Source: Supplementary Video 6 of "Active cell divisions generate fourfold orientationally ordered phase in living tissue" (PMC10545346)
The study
The authors film living Parhyale hawaiensis embryos by multiview light-sheet microscopy, flatten the curved trunk ectoderm into a 2D map, track cells, and ask how cell division relates to tissue organisation and flow.

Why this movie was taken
It follows one parasegment, which starts as a single row of cells perpendicular to the anterior–posterior axis, so the row's long direction is dorsal–ventral. No perturbation is described. Greyscale is probably a transgenic fluorescent nuclear marker; the black outlines are probably computed cell boundaries (Voronoi polygons). Coloured cells are apparently the tracked parasegment; the colour key is not given, but colours may mark division status. The yellow outline appears to follow one cell and its progeny. The flat map preserves angles but not areas, so apparent cell size can be distorted. Frames are about 5 min apart; the printed clock (h after egg lay) runs from 72:30 to 94:55. Scale bar 30 µm.

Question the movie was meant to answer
Where, when and in what orientation do cells of one parasegment divide, and how does their arrangement change?

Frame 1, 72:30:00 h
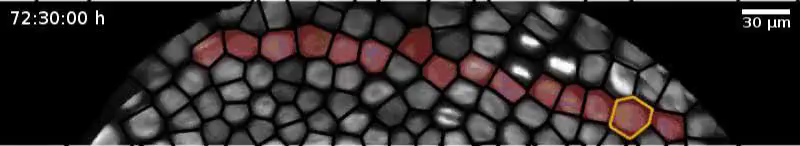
The ventral ectoderm of the *Parhyale* germband is a single-layered epithelium that builds the trunk as a cell grid. From other work, ectodermal cells line up in transverse rows, each founding one parasegment. Each row then divides in two largely stereotyped rounds oriented along the anterior–posterior axis, turning one row into two and then four, generally starting near the ventral midline and spreading laterally. Later divisions are less uniform. Oriented spindles would thus lengthen the body axis while keeping daughters in register. By tracking one parasegment, the experiment can test whether division timing and orientation create or preserve this order.

The tracked parasegment is still in its founding state: about fifteen cells form a chain one cell wide along the dorsal–ventral axis. Its alignment is incomplete, because the chain bends and steps near its middle, where an untracked neighbour indents it, so the row is probably still straightening. None of its nuclei shows clearly condensed chromatin, which suggests interphase. Cells beside one half of the row are already in mitosis, with compact, very bright chromatin, and a cell on the opposite side contains paired bars resembling anaphase. Division is therefore active around the row before it visibly begins within it.

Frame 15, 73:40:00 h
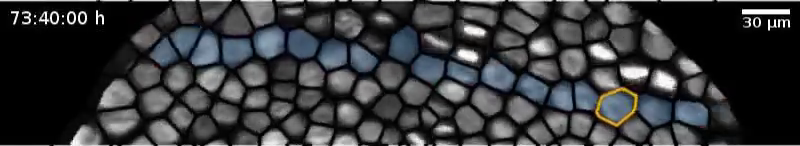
The tracked parasegment stays undivided for these 70 minutes while the row beside it goes through mitosis. The tracked chain grows from about fifteen to eighteen cells, but the extra cells join at its two lateral ends, so they were added to the tracked row rather than born within it.

In the neighbouring row, mitoses begin in a few cells, then appear farther out on both sides. Their chromatin forms plates parallel to the row. Beside the outlined cell, one such plate at 72:55 becomes two bars stacked along the anterior–posterior axis by 73:05, implying a spindle perpendicular to the row. If rows mature from anterior to posterior, as known from other work, the dividing side is probably anterior and the tracked row is next.

The outlined cell's boundary flattens briefly as that neighbour divides, then rounds out, suggesting only transient crowding. The central step persists. The whole row changes colour together without dividing, so the colour cannot simply mark individual divisions.

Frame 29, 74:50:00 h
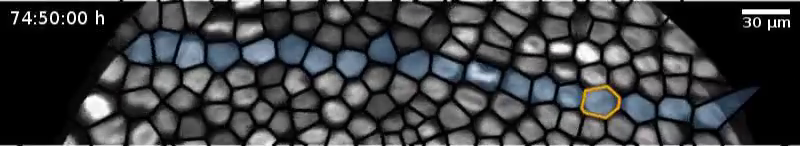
The tracked row is only now approaching its own division. At 74:50 the chromatin of one cell just off the row's centre brightens and compacts, probably prophase or prometaphase, after a fainter brightening ten minutes earlier. No tracked cell has split, and the outlined cell, farther lateral, remains in interphase.

Meanwhile the neighbouring row completes its divisions outward. Two plates near the outlined cell become stacked pairs of bars by 73:50. Toward the opposite flank, a pair forms by 74:05, and a plate farther out appears at 74:25. These spindles again lie roughly perpendicular to the row. The tracked row thus starts centrally while its neighbour is still dividing laterally, supporting overlapping waves that probably follow anterior-to-posterior maturation, though one cell cannot establish this.

The chain stays one cell wide and becomes smoother on the outlined cell's side; its central step softens but persists. A lateral cell outside the row also condenses by 74:40, so mitosis is not confined to the row-by-row wave.

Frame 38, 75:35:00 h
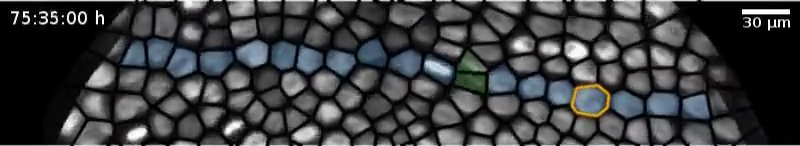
The parasegment begins turning from one row into two. The first cell to condense forms a metaphase plate parallel to the row by 75:00. By 75:05 its chromatin has separated into two stacked bars, so the spindle lay along the anterior–posterior axis. Separation fits within one frame interval, whereas the daughters' chromatin takes until about 75:30 to decondense. The daughters stay stacked at the parent's place in the row, deepening it locally to two cells. They change colour as their chromosomes separate, so, refining the earlier note, this colour change does follow individual division.

The adjacent cell on the side away from the outlined cell brightens by 75:20 and is plate-like by 75:30, with no split yet. Neighbours thus divide sequentially, probably through staggered cell cycles; two cells cannot establish a lateral wave. The outlined cell remains in interphase.

The neighbouring row is still dividing toward the opposite flank, again with stacked bars. The condensed lateral cell outside the row separates obliquely, closer to the dorsal–ventral axis, so orientation differs between regions.

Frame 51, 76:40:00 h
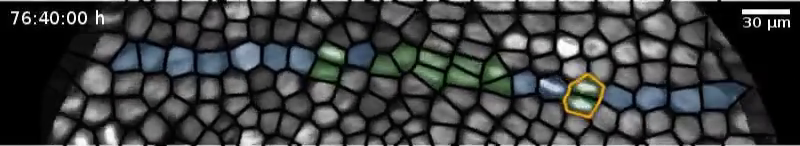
The parasegment's first division round is now spreading outward from the row's centre toward both flanks, but as a loose wave. After the first cell, five more divide. The two neighbours on the side away from the outlined cell split by 75:45 and 76:10, and the neighbour on the outlined side by 76:20. Mitosis then skips a cell on each front: a cell farther out splits by 76:30 while its inner neighbour stays in interphase, and the outlined cell condenses by 76:20, forms a plate by 76:30 and separates by 76:40, ahead of its two inner neighbours, one of which is condensed. Position probably biases timing, with each cell's own cycle adding scatter.

Orientation is tighter than timing. Every plate lies roughly along the row and every pair of bars stacks along the anterior–posterior axis, so two ranks emerge. One pair settles obliquely beside a skipped, displaced cell, suggesting local packing can shift daughters.

The adjacent row's far lateral cell also divides, by 76:10, so the two waves overlap.

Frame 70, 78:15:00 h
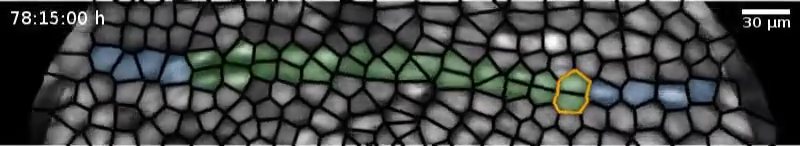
The first division round consolidates as skipped cells catch up and the front on the flank opposite the outlined cell moves outward. The outlined cell's condensed inner neighbour separates by 76:55, and the skipped cells split by 77:30 and 77:50. Skipping was therefore delay, probably cell-cycle scatter, not exit from the programme. On the opposite flank, two adjacent cells hold parallel plates at 77:30 and have both separated by 77:45; the next two follow by 78:00 and 78:10. No cell beyond the outlined one has split, though one there brightens, so the fronts advance unevenly.

These spindles again lie mostly anterior–posterior, producing a continuous band two cells deep with about four undivided cells at each end. The outlined daughters' shared boundary tilts as their neighbour divides, then swings back toward the row, suggesting packing corrects small misalignments. The central step smooths once the last skipped cell divides. At the far opposite flank, an untracked cell's plate runs anterior–posterior and apparently splits dorsal–ventrally, so orientation is probably region-specific.

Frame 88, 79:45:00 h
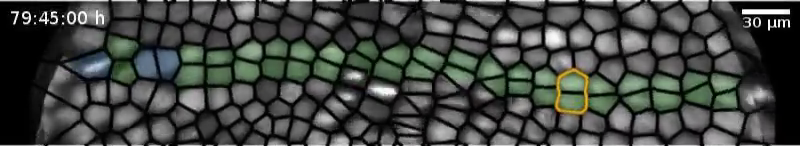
The first division round is nearly complete, and the next row has begun its own. On the outlined cell's flank the order is scrambled: the second-outermost tracked cell separates by 78:30, the outermost and the outlined cell's neighbour by 78:45, then a newly added edge cell by 79:00, and the cell skipped between them only by 79:15. On the opposite flank, the inner cell splits by 79:00 and the outermost by 79:30, while the two between them stay undivided and another edge cell joins with condensed chromatin. Timing near the flanks thus probably depends more on each cell's own cycle than on a relay from neighbour to neighbour.

Daughters still stack mainly along the anterior–posterior axis, and many shared boundaries line up into two ranks, though some near the centre remain oblique. The outlined daughters stay in interphase.

On the presumed posterior side, a central cell forms a plate by 78:30 and separates by 78:45; others follow on either side, mostly with similar spindles. This strengthens the case for overlapping anterior-to-posterior waves.

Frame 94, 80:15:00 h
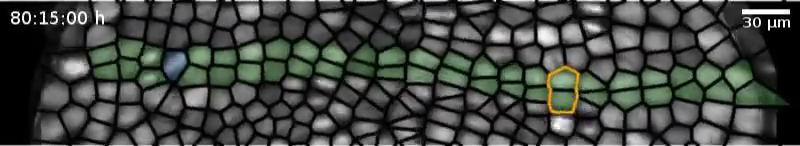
The tracked parasegment has almost completed its first division round, with one visible founder still undivided. On the flank opposite the outlined cell, the condensed edge cell separates into stacked, slightly tilted bars by 79:50. Of the two delayed cells inward of it, the outer one condenses from 79:55 and separates by 80:15, while its inner neighbour stays in interphase. These adjacent cells shared the delay but not the moment of entry, which again favours individual cell cycles over a neighbour-to-neighbour trigger. At the other end, a mitotic edge cell is replaced by 79:55 with two cells newly added to the tracked set, probably its daughters.

Across the row, interphase daughters hold a two-rank band. The outlined pair keeps its shared boundary nearly parallel to the row, even as the cell directly posterior forms a plate by 80:05.

The presumed posterior row's wave spreads both ways from its centre. An anterior cell, two to three cells from the outlined pair, also separates by 80:15, possibly an early second-round division.

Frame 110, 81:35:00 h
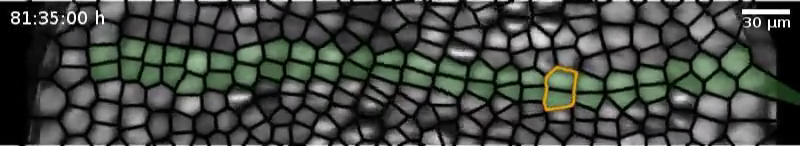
The parasegment completes its first division round and enters a pause as two ranks. The last founder forms a slightly tilted plate by 80:30 and separates along roughly the anterior–posterior axis by 80:40, about 5.5 h after the first. No tracked cell then divides through 81:35, and the oldest daughters have gone about 6.5 h without dividing again, probably because each must complete a full interphase. The two-rank band, including the outlined pair, keeps its arrangement.

The presumed posterior row continues its first round. Beyond the outlined pair, its cells divide almost in sequence toward the flank: one separates by 80:55, two adjacent plates by 81:10, and a plate appears farther out at 81:20. This run is more orderly than the tracked row's scattered timing.

In the presumed anterior tissue, a cell splits by 80:40 and two more by 81:35, with stacked bars, while another holds a plate. This strengthens the case for a second round starting there, so the tracked row is probably next.

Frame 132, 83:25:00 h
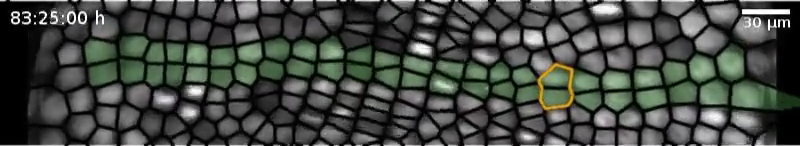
The parasegment is ending its pause. Its two ranks persist without a completed division, but by 83:25 the chromatin of one cell near the row's centre, apparently in the posterior rank, brightens and compacts. This is probably prophase of the second round, about 8 h after the first founder split and again near the centre. The outlined pair remains in interphase.

The presumed posterior row's first round is now reaching its flanks. Beyond the outlined pair, one lateral cell holds a plate at 82:30 while its neighbour condenses; both have separated into stacked bars by 82:50. On the opposite flank, a plate at 83:05 splits by 83:25 as a cell farther out condenses.

As the lateral pair divides, the tracked row's zigzag border beside it straightens and stays so. Because computed boundaries follow nuclear positions, this shows nuclei coming into register, probably as oriented divisions repack neighbours.

Near the centre of the anterior tissue, further stacked bars appear by 83:25, supporting a second round running ahead there.

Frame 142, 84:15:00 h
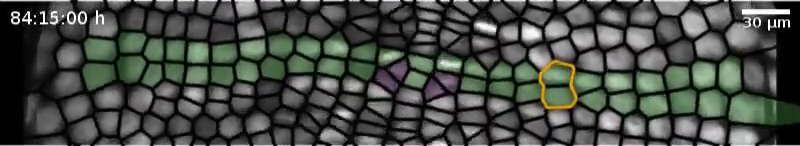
The parasegment starts its second division round, again near the centre of the row. The condensed posterior-rank cell forms a plate by 83:35 and separates along roughly the anterior–posterior axis by 83:40; it descends from the first founder to split, about 8.5 h earlier. A second posterior-rank cell divides by 83:50, with one undivided column between them. From other work, this wave runs from medial to lateral columns on both sides of a ventral-midline column (PMC5929908), so the column between is probably the midline and the round opens almost together in its two flanking columns. The new daughters change colour, suggesting that colour records division round. Both pairs' shared boundaries become oblique, probably as daughters repack in this crowded centre.

By 84:15 the anterior-rank siblings directly in front of these two pairs have condensed into plate-like chromatin but have not split. Sister cycles thus differ by at least 25 to 35 minutes, with the posterior sister leading, as reported before (PMC5929908).

The outlined pair and flanks remain in interphase. In the presumed posterior row, the condensed flank cell separates by 83:35, while mitoses in anterior tissue continue, including toward the outlined flank.

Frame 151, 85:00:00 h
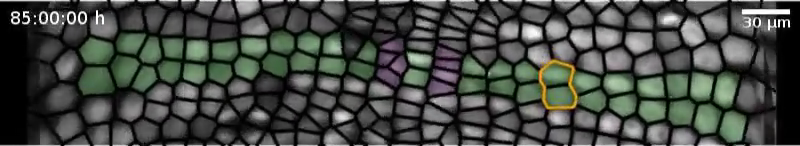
The parasegment now reaches four cells deep, but only in the two columns flanking the probable midline column. Their condensed anterior-rank cells separate along roughly the anterior–posterior axis, the one nearer the outlined pair by 84:20 and the other by 84:30. Each follows its posterior sister by about 40 minutes, supporting a posterior lead within each column and closely matched timing on the two sides. The column between them remains two cells deep, so divided neighbours on both sides do not trigger immediate entry, and a midline column may keep its own schedule.

Repacking differs between the two columns. Daughters nearer the outlined pair settle by 84:50 into a straight stack with nearly parallel shared boundaries, whereas those in the other column remain staggered. Oriented division thus supplies the ranks, while subsequent packing probably decides how neatly they align.

The outlined pair and flanks stay in interphase; the edge cell's abrupt shortening reflects its computed boundary. Two rows posterior, adjacent plates at 84:40 become stacked bars by 84:50, probably another row's first round, extending the anterior-to-posterior sequence.

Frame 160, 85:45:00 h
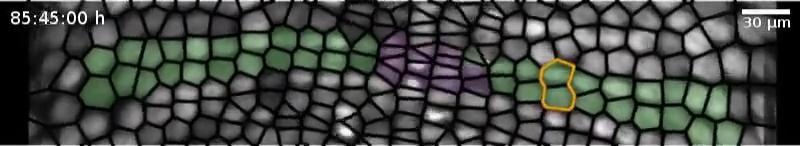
The parasegment's second round fills in its centre, as the lagging central column divides and a fourth column on the outlined side begins. In the central column the anterior-rank cell is bright and compact by 85:10 and has split by 85:25. Its posterior partner holds a plate through 85:40 and splits by 85:45. This column thus divides about 95 to 125 minutes after the first cells of the two columns flanking it, and in the reverse order. A posterior lead is known in Parhyale as a slight tendency (PMC5929908), so this column departs from it, probably because ventral-midline cells keep their own schedule.

In the fourth column the posterior cell splits by 85:25 while its anterior partner stays undivided. New daughters stack roughly along the anterior–posterior axis, giving three adjacent columns four cells deep and a fourth with three. The undivided anterior cell's boundary narrows to a wedge, probably because neighbouring nuclei crowd it.

The outlined pair and both flanks remain in interphase, two ranks deep. In the presumed posterior row, a posterior-rank cell just off the centre holds a plate by 85:45.

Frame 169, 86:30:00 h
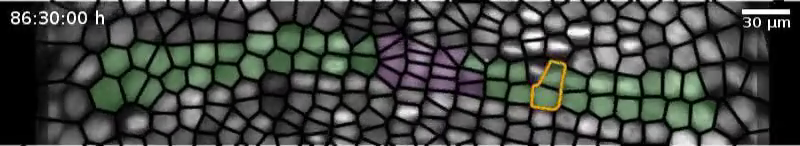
The parasegment's second round pauses briefly, then extends toward the flank opposite the outlined cell, while the next row begins its own. No tracked cell completes division. By 86:20, however, a posterior-rank cell two columns beyond the divided centre condenses into plate-like chromatin parallel to the row, still unsplit at 86:30. Its inner neighbours remain in interphase, so this front again skips a column. The wedge-shaped anterior cell of the fourth column also stays undivided, about an hour after its posterior partner split.

In the presumed posterior row, the plate just off the centre, in the posterior rank, becomes stacked bars by 86:00. This daughter of a cell that split at 78:55 opens that row's second round after about 7 h, again in the posterior rank.

Around the outlined pair, the anterior tissue's probable second round arrives in a burst. The cell just anterior condenses by 86:00 and separates along roughly the anterior–posterior axis by 86:25; more laterally, a plate becomes stacked bars by 86:20, and several neighbours divide by 86:30. The outlined pair stays in interphase, but its anterior member becomes narrow and tilted as an untracked new daughter wedges in beside it. Divisions outside the parasegment can thus locally disturb its border. Farther out on this flank, the two ranks shift inward and straighten, probably through tissue-scale repacking.

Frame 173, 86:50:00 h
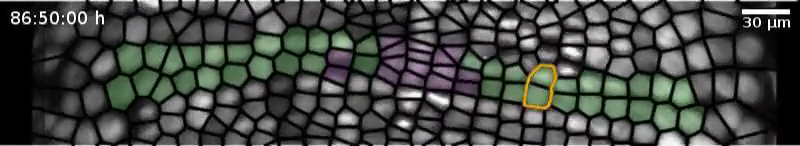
The parasegment's second round advances toward the flank opposite the outlined cell, leaving a delayed column behind. The posterior-rank plate separates by 86:35 along roughly the anterior–posterior axis, and its daughters largely decondense by 86:50. Their column is now three cells deep, while the column between them and the centre stays undivided. The fourth column's wedge-shaped anterior cell still waits, about 85 minutes after its posterior partner split, so sister cycles can diverge well beyond the 40 minutes seen beside the midline.

Near the outlined pair, an anterior cell condenses by 86:35, forms a plate and separates by 86:50. The pair stays in interphase; its notch smooths and its anterior member widens, suggesting that the earlier distortion was transient crowding relieved by repacking.

In the presumed posterior row, the second round that opened at 86:00 continues: a central plate separates by 86:45 while another appears beside it. Its opening interval of about 7 h, against about 8.5 h in the tracked row, suggests a similar cycle offset in time, though not an identical one.

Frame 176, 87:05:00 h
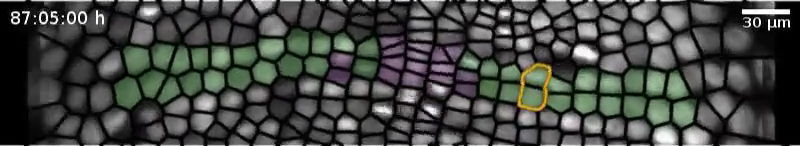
The parasegment gains no divided cells in these 15 minutes, but its most delayed central cell is probably entering mitosis. The wedge-shaped anterior cell of the fourth column shows brighter, uneven chromatin from 87:00, still unsplit at 87:05, about 95 minutes after its posterior partner divided. The skipped column toward the opposite flank stays two cells deep, and the outlined pair remains in interphase.

The presumed posterior row's probable second round picks up near its centre. Two neighbouring plates separate along roughly the anterior–posterior axis, one by 87:00 and the other apparently by 87:05, while a third cell, toward the flank opposite the outlined cell, condenses and stays unsplit. Anterior to the outlined pair, one cell splits into stacked bars by 87:05, and another, slightly more lateral, holds compact, very bright chromatin.

Cells at both lateral ends shift inward while keeping their neighbours, so the row narrows slightly. This is probably tissue-scale flow rather than local intercalation, though changing map projection could contribute.

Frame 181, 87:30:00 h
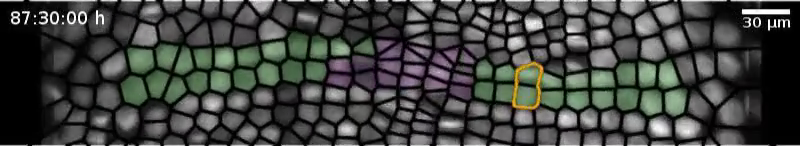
The parasegment's second round now closes its central gaps, as two delayed cells divide. In the skipped column toward the flank opposite the outlined cell, the posterior-rank cell splits by 87:15, about 40 minutes after the posterior cell just lateral to it. The fourth column's wedge-shaped anterior cell follows by 87:20, about 110 minutes after its posterior partner, widening the known spread between partner cycles. Six adjacent columns have now entered the round: four are four cells deep, and the two toward the opposite flank are three deep. In those two, only the posterior cell has divided, which supports a posterior bias there but not a fixed order.

The outlined pair and both flanks stay in interphase. Just anterior and slightly lateral to the pair, the bright cell forms a plate parallel to the row by 87:10, becomes stacked bars by 87:15, and its daughters largely decondense by 87:30. Its posterior daughter ends beside the tracked border, where the nearby cells are briefly notched, probably by repacking.

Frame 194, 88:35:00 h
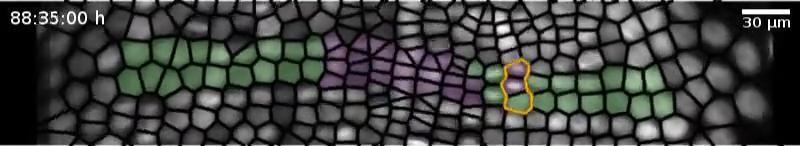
The parasegment's second round completes the two columns facing the opposite flank and reaches the outlined clone. In those columns the remaining anterior cells follow their posterior partners: the outer one, plate-like by 87:40, splits by 88:00, and the inner by 88:25, lags of roughly 85 and 70 minutes. All six central columns are now four cells deep.

On the outlined side, the next column's posterior cell condenses by 88:00 and splits by 88:15, its anterior partner lagging. The outlined anterior cell condenses by 88:15 and separates by 88:35 along roughly the anterior–posterior axis, making three stacked cells. It leads its posterior partner and the inner neighbouring column, where brighter chromatin suggests approaching mitosis, so posterior priority is again only a bias.

The outlined cell trailed the first founder by about 95 minutes in round one, but its first second-round division trails the row's by nearly five hours. The interval is about 12 h, against about 8.5 h centrally, so lateral cells probably cycle more slowly and widen the wave.

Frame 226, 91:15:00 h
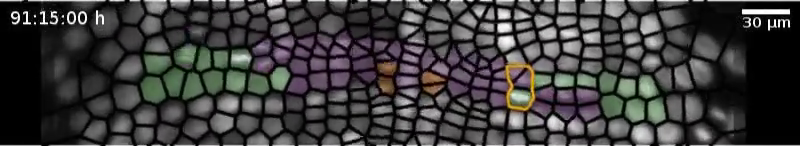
The parasegment begins a third division round at its centre while the second is still spreading through its flanks. In the posterior half of the central block, one cell divides at 90:05 and another at 91:05. They lie in the two columns flanking the probable midline column, which itself stays undivided, and they follow their own birth by only about 6.5 and 7 h. Both daughter pairs take a third colour, strengthening the reading that colour records division round. Both separate roughly along the anterior–posterior axis; the first pair tilts within five minutes, so its oblique boundary reflects repacking rather than the division itself.

The second round still advances separately in each rank. Toward the opposite flank, two posterior cells divide by 89:30 and the adjacent anterior cells by 90:45, with condensed chromatin farther out by 91:15. Beside the outlined clone, both inner neighbours divide by 88:40 and the last delayed anterior cell by 89:05. Three posterior cells lateral to the clone divide by 91:00, two from parallel plates at 90:50, while their anterior partners wait. The outlined posterior cell only now forms a plate, about 2 h 45 min behind its sister. The sister's daughters' shared boundary has tilted, probably through repacking.

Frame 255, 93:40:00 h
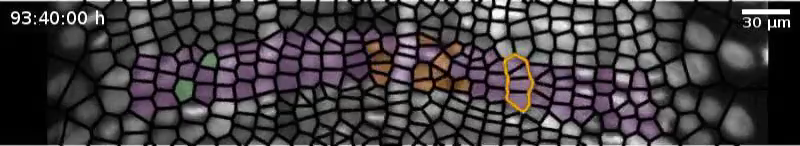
The parasegment nearly finishes its second round at the flanks while its third spreads through the centre and loses its common orientation. The outlined posterior cell separates by 91:25, completing a stack of four; the clone pinches between its sister pairs, then smooths by 92:05, probably through repacking. Lateral to it, the lagging anterior cells divide one by one through 93:40, leaving no undivided second-round cell on that flank. On the opposite flank, two cells still wait, one in each rank, although cells farther out have split by 92:50. The second round has thus lasted at least 10 h, against about 5.5 h for the first, consistent with cell cycles drifting apart.

Beside the midline, a third-round cell splits along the anterior–posterior axis by 92:25 and several more by 93:40, in both anterior and posterior ranks. At 93:25 one at the posterior edge separates into side-by-side bars, along the dorsal–ventral axis, and one at the anterior edge separates obliquely toward it, so spindle orientation itself is loosening, not just packing. The daughters form irregular clusters flanking an undivided column of four cells. This is the column that lagged behind its neighbours in round two, probably the ventral midline, which may follow a separate division programme.

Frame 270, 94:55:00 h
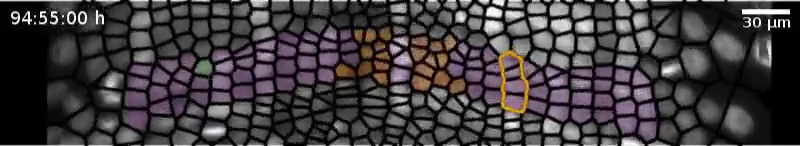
The parasegment ends the movie with two division rounds running at once. In the second, the delayed posterior cell on the flank opposite the outlined clone splits between 94:20 and 94:30, but the anterior cell is still undivided at 94:55. This round has therefore lasted over 11 h and is unfinished.

The third round spreads on both sides of the probable midline column, which keeps its single file of four undivided cells. It fills in the cluster on the outlined side by 94:10. In the opposite cluster an anterior-edge cell splits by 94:20, and at 94:45 a cell one column farther lateral divides at the posterior edge. Both place their daughters side by side along the dorsal–ventral axis, whereas other third-round pairs stack along the anterior–posterior axis. Mixed division axes, together with crowding, thus leave the clusters irregular, while most columns lateral to them, still in their second-round state, keep a recognisable grid; the outer opposite flank is uneven around its late cells.

The outlined clone stays a coherent, slightly tilted file without entering round three. Order thus probably depends on aligned divisions plus repacking, and wanes where later divisions stop sharing one axis.

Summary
The parasegment turns a single row of founder cells into a grid through aligned divisions, followed by repacking of the daughters. At 72:30 it is a bent chain one cell wide, still undivided while the presumed anterior row is already in mitosis. Its first round begins near the centre at 75:05, spreads unevenly toward both flanks and ends about 80:35, leaving two ranks. After a pause, the second round starts at 83:40 and 83:50 in the two columns flanking the probable ventral midline. Each column deepens to four cells, often after a three-cell stage because partner cells divide at different times. This round is still unfinished at 94:55, when one anterior cell remains undivided. A third round starts in the same two flanking columns at 90:05 and 91:05, leaving irregular clusters there while most lateral columns keep their grid. Neighbouring rows go through similar, time-shifted waves, consistent with the medial-to-lateral and anterior-to-posterior waves known from other work (PMC5929908). Position probably sets approximate timing, and individual cell cycles add scatter.

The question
The movie answers this for one parasegment. Where and when are clear: divisions start centrally and spread laterally with skipped cells, seen at 78:15 (first round), 84:15 and 87:05 (second) and 94:55 (third, with the second unfinished). In round one, 20 of 22 measured daughter pairs separate within 30° of the anterior–posterior axis, and in round two all 39 do, so one rank becomes two, then four. The outlined cell shows this, ending as a coherent file of four. Third-round orientation is mixed: the first pairs still separate anterior–posteriorly, but from 93:25 several separate close to dorsal–ventrally, and repacking tilts others. Order is lost beside the midline as that round proceeds, but one unperturbed parasegment, viewed as nuclei with computed boundaries, cannot show that division orientation causes order.

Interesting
1. Sister cycles drift apart. In round two the posterior partner divides first in nine of the thirteen columns nearest the midline, in line with the slight posterior lead reported before (PMC5929908). The outlined clone reverses it, its anterior cell dividing at 88:30 and its posterior sister at 91:25, as does the midline column. Sisters may inherit different cell-cycle states, or rank-specific signals may act. The asynchrony is clear, its cause unknown. Combine lineage tracking with a FUCCI-type cell-cycle reporter.

2. Lateral delay grows because lateral cells cycle more slowly. From the founder's division to the first division of its daughters takes about 8 h in the columns beside the midline, about 10 h two to three columns out and about 12 h four to five columns out, on both sides. The outlined cell trails the first founder by 95 minutes, but its first second-round division trails the row's by nearly five hours. Confidence is good for this parasegment. Measure cycle length against lateral position across embryos.

3. The central column lags its two neighbours by more than 90 minutes in round two, then stays undivided for over 9 h, while cells beside it divide again after about 6.5 to 7 h. It is probably the ventral midline, restrained by its own programme, but it may simply divide later. Confidence is moderate. Film longer with a midline marker such as *single-minded*, then ablate the midline or disrupt the gene and look for changes in neighbouring division timing and orientation.

